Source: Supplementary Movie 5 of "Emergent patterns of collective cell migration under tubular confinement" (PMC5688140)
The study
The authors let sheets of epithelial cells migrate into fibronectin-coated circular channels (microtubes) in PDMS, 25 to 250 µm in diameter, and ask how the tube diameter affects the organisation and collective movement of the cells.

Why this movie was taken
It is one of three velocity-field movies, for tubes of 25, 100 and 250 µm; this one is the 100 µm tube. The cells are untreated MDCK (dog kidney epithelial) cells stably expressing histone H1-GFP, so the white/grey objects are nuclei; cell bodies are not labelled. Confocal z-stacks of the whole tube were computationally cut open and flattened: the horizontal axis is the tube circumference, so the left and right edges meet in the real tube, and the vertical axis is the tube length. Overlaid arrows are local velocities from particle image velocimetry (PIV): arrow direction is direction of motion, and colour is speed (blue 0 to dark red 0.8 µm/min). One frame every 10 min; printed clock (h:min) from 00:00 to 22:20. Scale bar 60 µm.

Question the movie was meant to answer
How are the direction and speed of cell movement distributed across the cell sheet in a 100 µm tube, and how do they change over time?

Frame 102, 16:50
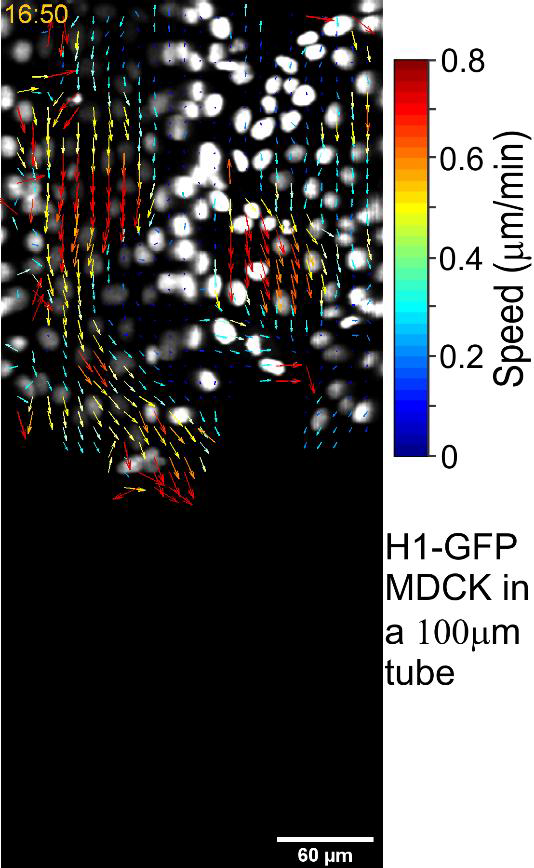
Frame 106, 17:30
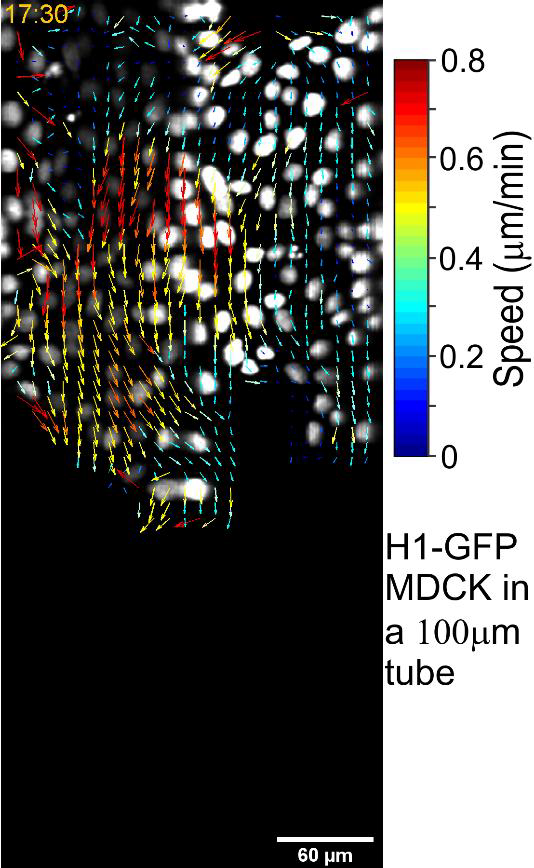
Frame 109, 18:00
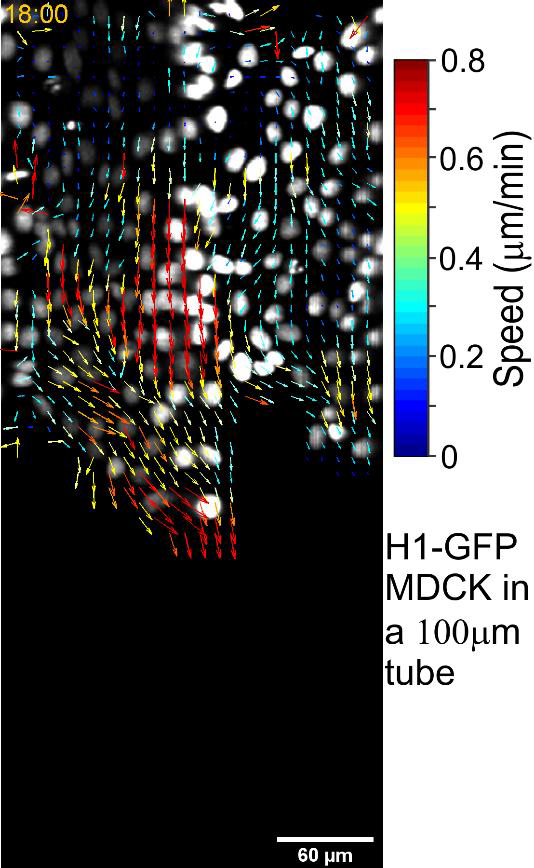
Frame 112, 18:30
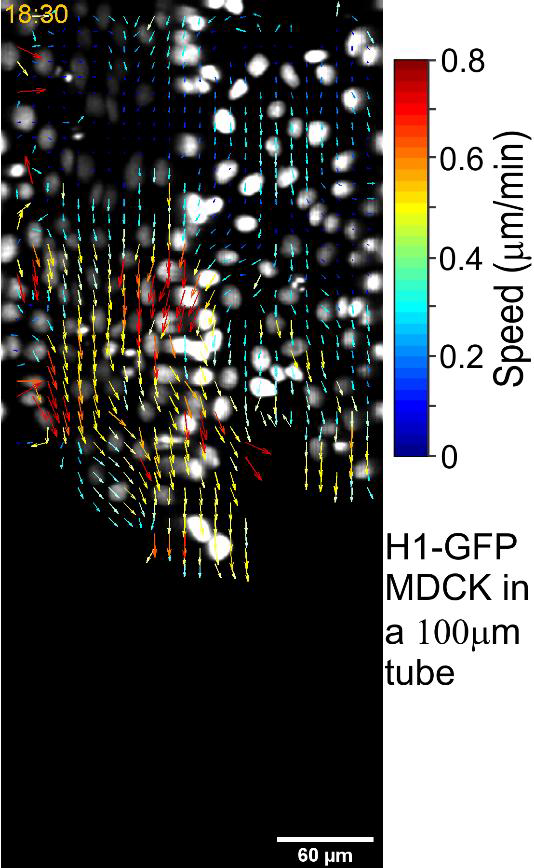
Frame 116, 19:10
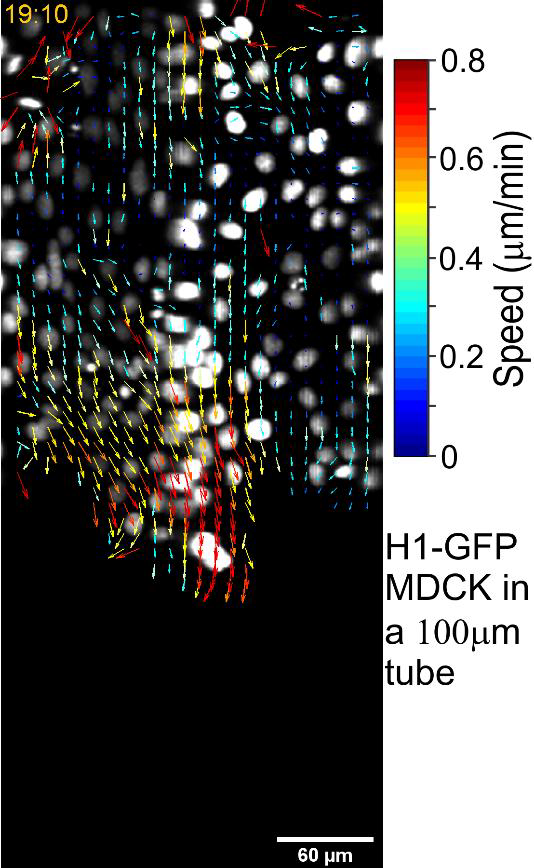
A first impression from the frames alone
A pulse of fast motion travels forward through the sheet faster than the cells. Seen: a patch of cells moving at 0.6–0.8 µm/min shifts from mid-sheet at about 17:20 to the front by 19:00–19:10. Its rear rows slow while its forward rows speed up. Along the border its peak covers about 175 µm in roughly 100 min (about 1.75 µm/min), whereas nuclei inside move at about 0.7–0.8 µm/min, so motion is handed from cell to cell. The tip nearly stalls until the pulse arrives. Established: in flat MDCK sheets, ERK and tension waves mostly start at the free edge and run rearward. Inference: this pulse is launched from behind, by crowding, junctional pushing or sequential repolarisation. One event in one tube; two merging streams could mimic a wave.

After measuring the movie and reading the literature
Fast-motion zone overtakes cells heading for front
In one sheet of kidney cells crawling through a 0.1 mm tube, a zone of fast forward motion moved from mid-sheet towards the tip about twice as fast as the cells in it, overtaking 17 of 22 tracked cells, but whether it passed smoothly from cell to cell or jumped from one group to the next is unresolved.

The claim needs three tests: does the fast zone outrun its cells, do cells take up the motion one after another, and does this repeat? The first passed, the second failed at single-nucleus level, the third is weak.

Against first. Across the whole path forward nuclei peak later (n=26, rho 0.52, p=0.006), but inside the rear group (n=11, rho -0.16) and the forward group (n=15, rho 0.00) there is no order. A smooth relay is therefore not shown; a two-step jump from one group to the next fits as well. Smooth tracer timing may reflect PIV blurring. In this tube forward motion is not the rule: 2 forward and 3 rearward episodes, and without the event the whole-movie correlation leans rearward.

For. With arrows removed, motion recomputed and nuclei tracked, the fastest row of the border sector goes from 125 to 295 µm between frames 106 and 116, at 1.4-2.0 µm/min, while cells on it average 0.64. It overtook 17 of 22 nuclei, or 10 of 17 using the zone's centroid. Rear rows stop or reverse while forward rows are fast. So this is not one patch of fast cells carried along.

The sweep began earlier, around frame 95, in the dim sector, and drifted round the tube. The tip slowed twice rather than waiting once.

Cause is untested. Before the surge the tip had pulled away, cells behind it recoiled and a thin, stretched zone opened; compression then moved forward and density in its path rose. I favour a catch-up into that zone (45%), with two successive or merging surges close behind (35%). Launch by crowding is not supported, since density did not rise first. Pushing and repolarisation cannot be told apart with nuclei only.

Repeat: 1 of 2 other velocity movies. The 250 µm tube has 5 fast-forward episodes (3 resting on more than one window) against 1 rearward; the largest mobilises a stalled sector from behind at about 1 µm/min. The 25 µm tube had no coherent windows.

The source paper plots the streak in Fig. 5d, apparently from this tube, and describes fast motion in the frontier region; its named waves run rearward in division-blocked tubes. Supplementary Fig. 8 shows only flattening and front displacement. The nearest paper, PMC5990758, finds backward waves and notes that predicted forward ones had not been seen. What is left as new is one measured forward ridge that outruns its cells.

Next: several tubes, 3D tracking, and force or ERK readouts.

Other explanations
1. Two successive surges, or merging streams, giving a two-step jump (~35%). For: no ordering within the rear or forward group; rear part switches on almost together; peak row sits at 255 µm for frames 112-114, then 295; oblique vectors and an earlier start in another sector. Against two unrelated surges: one continuous ridge, also in the whole-circumference average and in Fig. 5d. 
2. One fast patch carried forward by the same cells (<10%): 17 of 22 nuclei overtaken (10 of 17 by centroid), rear cells stop. 
3. Delayed pull from tip outgrowth at about frame 93 as trigger (compatible with the catch-up view): timing fits, but intervening cells moved backwards and no rearward ridge links tip and launch site in the border sector. 
4. Artefact of PIV, arrows, repeats or flattening (<5%): motion recomputed and tracked, streak matches Fig. 5d; no repeated frames in this movie. 
5. One phase of a two-way oscillation (open): 3 rearward episodes in the same tube, the largest at -1.6 µm/min after 1040 min.

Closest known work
Nearest: PMC5990758 (opened by passages). MDCK without proliferation; velocity waves arise at the front and travel backwards; it notes that two earlier papers' simulations predict forward waves, that experiments show backward ones, and that the discrepancy is uninterpreted. Same: travelling velocity pattern in an expanding MDCK sheet. Different: here forward, single, in a tube with division. 
PMC5688140 (source, opened): plots the streak, names only rearward waves. 
PMC4109844 (opened by passages): HGF/SF-induced backward wave of acceleration and stretching. 
PMC7235313 and PMC12377714 (abstract openings only): front-to-rear polarisation and EGFR-Ras-ERK propagation. 
Left as new: a measured forward ridge faster than its cells, in one tube. No experimental forward pulse appeared in 5 searches, a weak absence.

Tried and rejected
Smooth relay inside sub-ranges: not found. Launch by crowding: no prior density rise. First PIV run gave no output, rerun. Connected-component slopes gave 0.6-0.85 µm/min even on the event, so failed their positive control. Whole-movie lagged correlation gave no single pattern speed; without frames 94-124 it leans rearward (-8 to -36 µm shift at 30-60 min). First 250 µm analysis spoilt by repeated frames, redone. Only 115 of 916 (main) and 90 of 5,119 (250 µm) windows were coherent; windows overlap, so they were grouped into episodes. Outside the event the main movie has 25 forward and 23 rearward windows; grouped, 48 of 49 forward windows fall into one long chain (640-1320 min) that includes the event, so they are not separate repeats. The slope from nuclear tracks (2.4-2.8 µm/min) is too ragged to quote as a speed.

